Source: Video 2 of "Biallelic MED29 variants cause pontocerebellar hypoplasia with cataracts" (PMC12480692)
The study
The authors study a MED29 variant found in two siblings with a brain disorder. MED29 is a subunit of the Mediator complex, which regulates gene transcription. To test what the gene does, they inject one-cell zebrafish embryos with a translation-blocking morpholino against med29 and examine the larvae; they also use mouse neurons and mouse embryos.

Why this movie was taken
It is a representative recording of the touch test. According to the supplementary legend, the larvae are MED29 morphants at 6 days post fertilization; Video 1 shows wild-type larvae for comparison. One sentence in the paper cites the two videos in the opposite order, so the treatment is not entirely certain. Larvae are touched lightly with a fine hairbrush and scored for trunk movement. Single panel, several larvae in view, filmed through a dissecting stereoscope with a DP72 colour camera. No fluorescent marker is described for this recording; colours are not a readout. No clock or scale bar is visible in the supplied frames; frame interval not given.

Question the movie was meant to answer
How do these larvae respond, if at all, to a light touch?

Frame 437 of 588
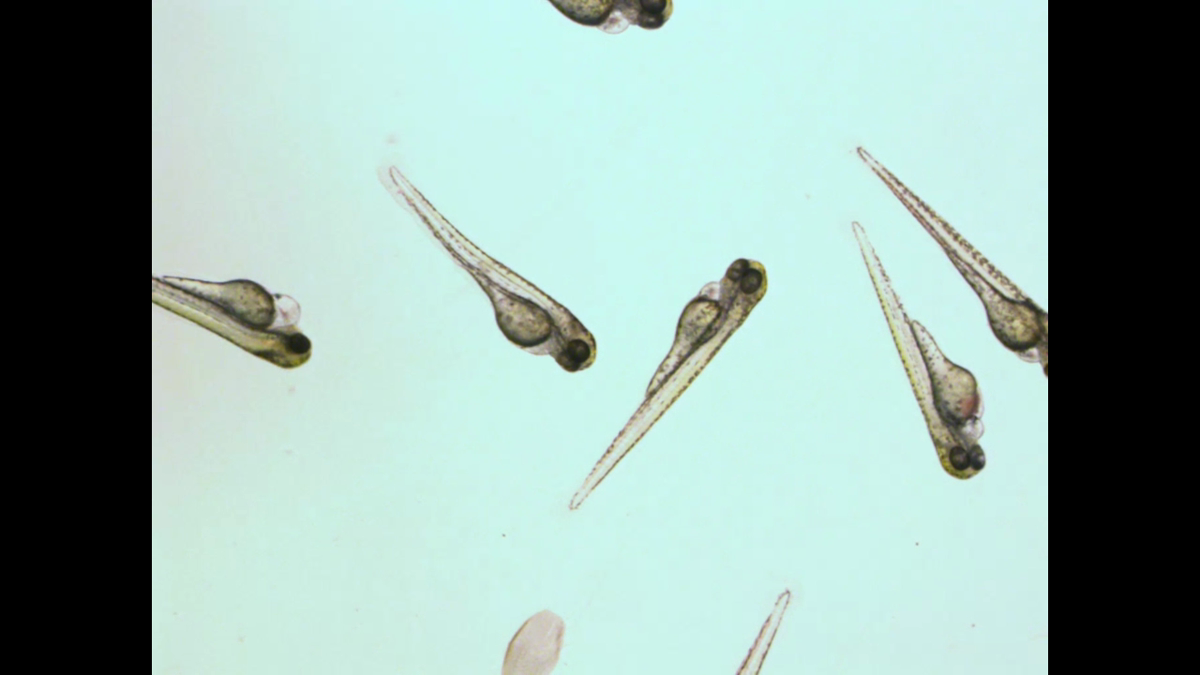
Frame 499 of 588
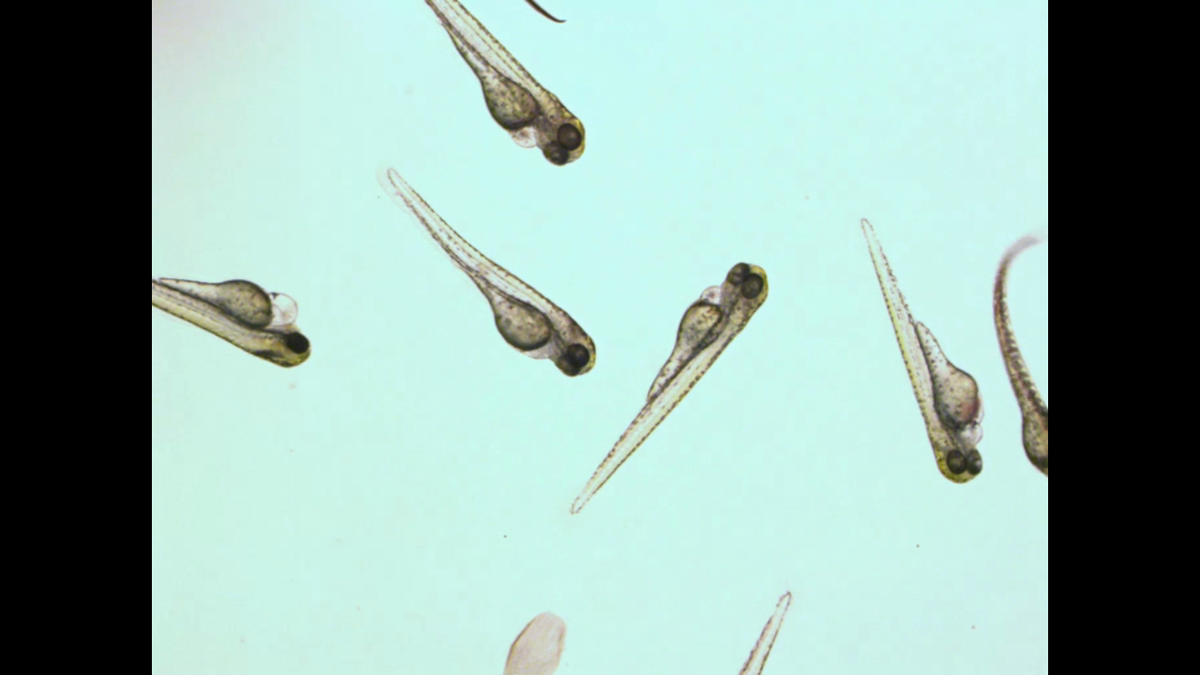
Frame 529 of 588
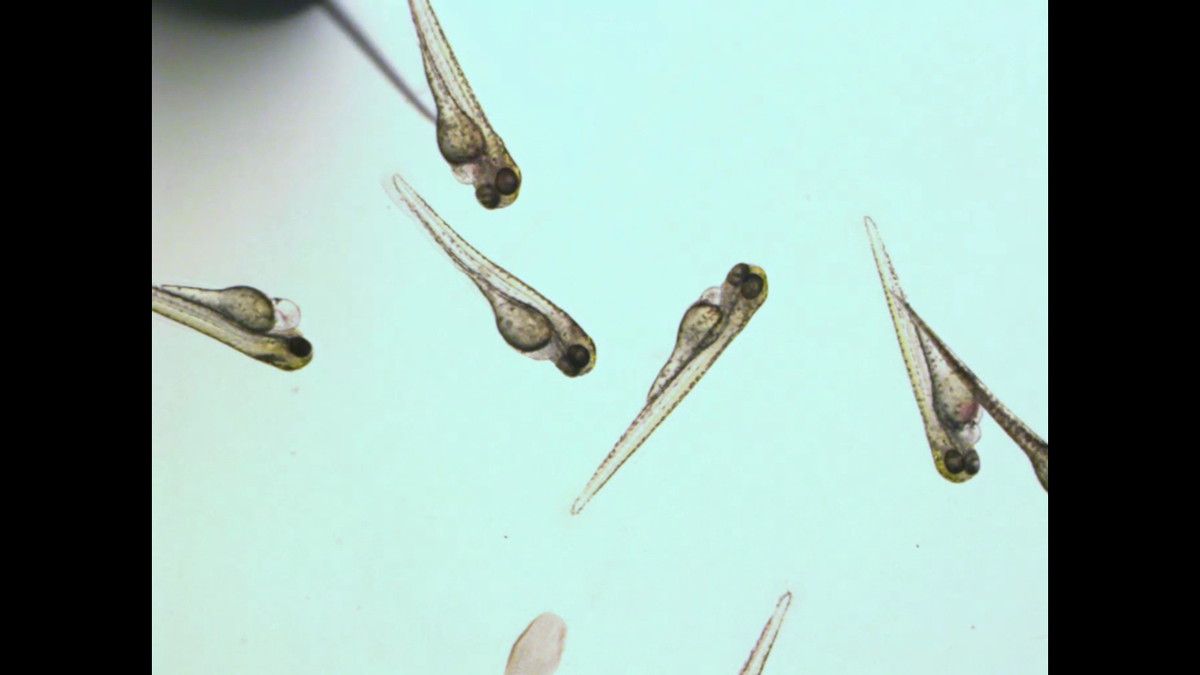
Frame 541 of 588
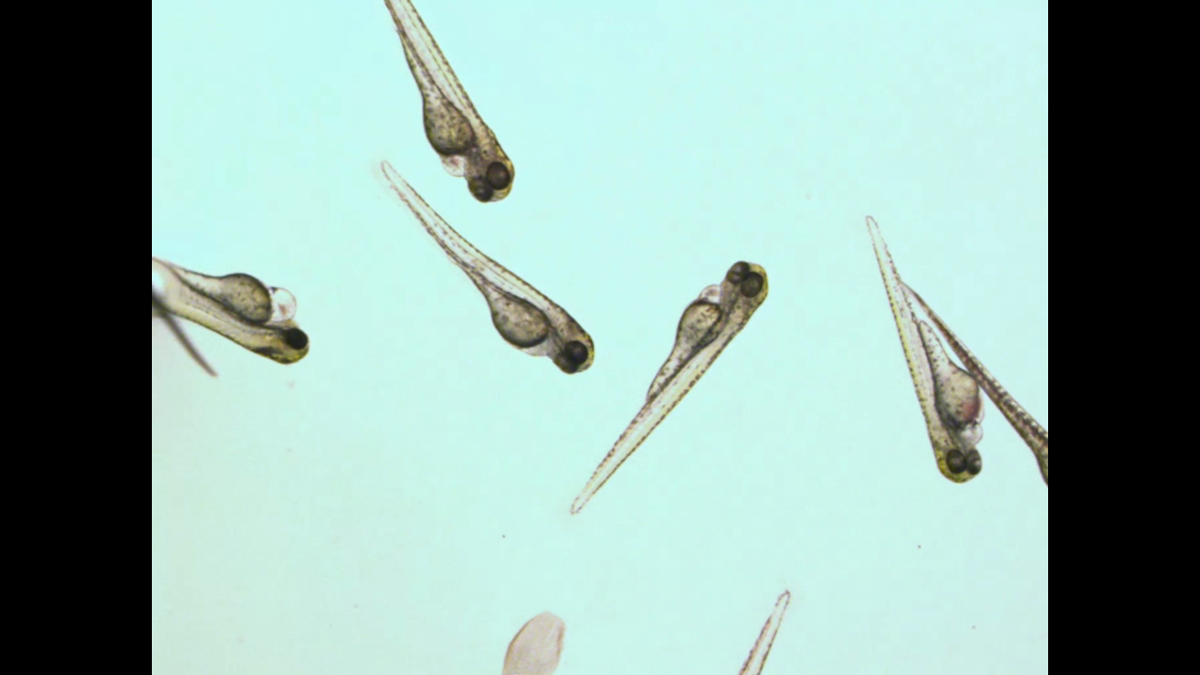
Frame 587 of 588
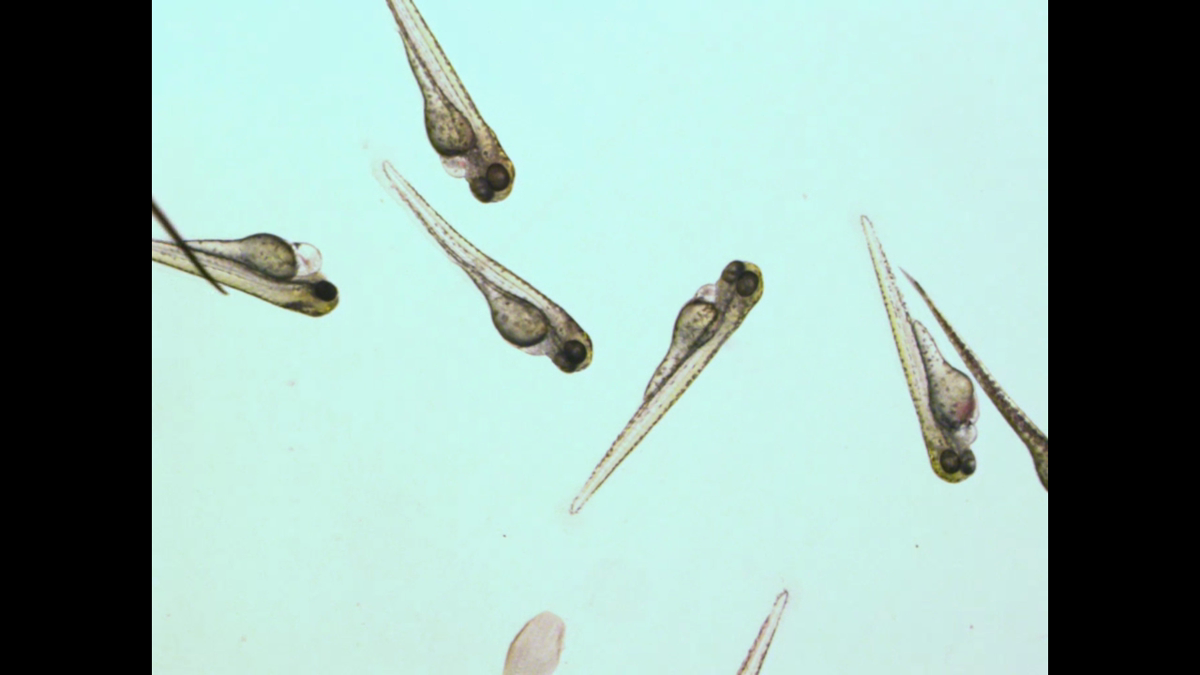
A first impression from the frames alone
Sustained large bends that turn the body but barely move it forward: weak swimming, coiling or a struggle-like motor pattern. Seen: with the brush far away, the tail takes deep curves of opposite sign (469, 486, 499, 503, 520). Curvature is strongest in the caudal half, the trunk stays fairly sharp in several images, and the body mainly reorients. Known: mature escape and swim bouts use brief, fast bends travelling from head to tail; coiling is an earlier behaviour, and struggling uses slow, large bends. Inference: the motor programme itself may be abnormal or immature, beyond simply weak muscle. Caution: each camera image is held for three or four frames, so fast tail beats would be aliased and could look like a slow rhythm.

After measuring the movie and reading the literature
Weak fish larva thrashes but travels half a length
One zebrafish larva labelled as having reduced MED29 flexed its tail strongly from side to side yet advanced only about half a body length, but the camera took too few pictures to tell whether the tail beat itself was slow, reversed or normal.

What cannot be settled comes first. The file does not resolve tail beats, and there is no control-morpholino or high-speed recording, so neither the beat rate nor the true direction of the bending wave can be known. Everything below concerns one bout in one larva, one of the two that swam among about six brushed.

The bout is real. Over 17 distinct images (462-522) the tail alternates between bends of about 30 to 90 degrees, against 5 degrees or less at rest. Bending is mainly caudal. The larva does not mainly reorient: its tail-base heading returns to where it started, while the tail tip ends about half a body length away, mostly forward. Nor was the bout clearly spontaneous, since it began in the image in which the brush shoved the top larva. Other larvae hardly shifted, so the movement was active.

The bend order gave a suggestive result. In 8 to 9 of 11 unclipped image pairs the tail end changes before the middle, as if the wave ran from tail to head. Tadpoles use such a pattern to struggle when gripped. But each image is held for three or four frames, and a simulated normal wave sampled just below its own rate looks equally reversed. The fish moved forward, which I take as favouring a disguised normal wave; that is inference. The test was also chosen after seeing the data.

A second check went partly against me. Objects pushed about 30 pixels per image stay sharp, so exposures are short. If the tail were beating far faster than it appears, its tip should be smeared much more than the slow path predicts. It exceeds a central estimate in about 7 of 12 images and a generous one in about 5 of 12, by small amounts. Slow beating therefore remains possible, and I have withdrawn the stronger claim.

What stands is poor thrust in this larva. In the wild-type movie 4 of 4 responders were gone within one or two image intervals. The authors' legend already says acceleration is reduced; their text and Fig. 2F give only whether larvae responded. The nearest opened study, of dystrophin-deficient larvae, found unaffected stroke amplitude, slower strokes and less distance, an outward resemblance only.

An unseen obstacle, weak muscle, weak drive and general delay all remain open.

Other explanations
1. Real struggle-like pattern, slow with tail-to-head bends (about 12%). For: apparent tail-first order in 8-9 of 11 pairs, large bends, mixed smear test that leaves slow beating possible. Against: aliasing gives the same order, the fish is not held, and it moves forward. In tadpoles, struggling was evoked by gripping, at about 4 Hz in the model commands.
2. Persistent immature coiling (about 3%). For: the first bend (466) involves the trunk. Against: repeated alternating bends and S-shapes with forward travel.
3. Ordinary swimming blocked by the dish wall or an obstacle out of view (about 12%). For: the head is beyond the frame edge in most images and the fish comes to lie across its neighbour. Against: no wall visible; it still advances half a length.
4. Passive movement by brush or water flow (about 3%). For: onset coincides with the push on the top larva (1 coincidence). Against: still larvae barely shift and bends continue at 488-507 while the top larva is nearly still.

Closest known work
Nearest opened: PMC12180146 (passages): dystrophin-deficient zebrafish larvae filmed at 1000 frames/s keep tail-stroke amplitude, beat more slowly and go less far. Same: large bends with poor travel. Different: gene and tissue, and beat rate measured there, not measurable here.
PMC12480692 (source, passages opened): same movie, general weak burst.
PMC12723385 (passages opened): tadpole struggling is slow, with tail-to-head propagation, when gripped. Same: apparent order. Different: species, restraint, 240 frames/s.
PMC4183566 (passages opened): normal larval swimming is a side-alternating head-to-tail wave.
Abstracts only: PMC8921517 (S-shaped slow swimming), PMC12021414 (Purkinje cells and posture), PMC7295610 (exosome hypoplasia model), PMC3080914 (med12 hindbrain); openings show no matching bend pattern.
Left as new: only that one MED29 morphant made a multi-beat bout with little gain; the timing is undetermined.

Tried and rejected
Withdrawn: that tip smear proves the tail moved several times faster than it appears; the image-by-image test was mixed. Rejected: mainly reorienting (heading returns) and passive drift. Midline tracing failed once, was redone, and remains poor at the frame edge and in overlaps. The first wave-order script stopped with an error after printing its table; the corrected run is a check. Wild type could not serve as a bend-by-bend control. Searches found no direct match; the search covers only open papers.

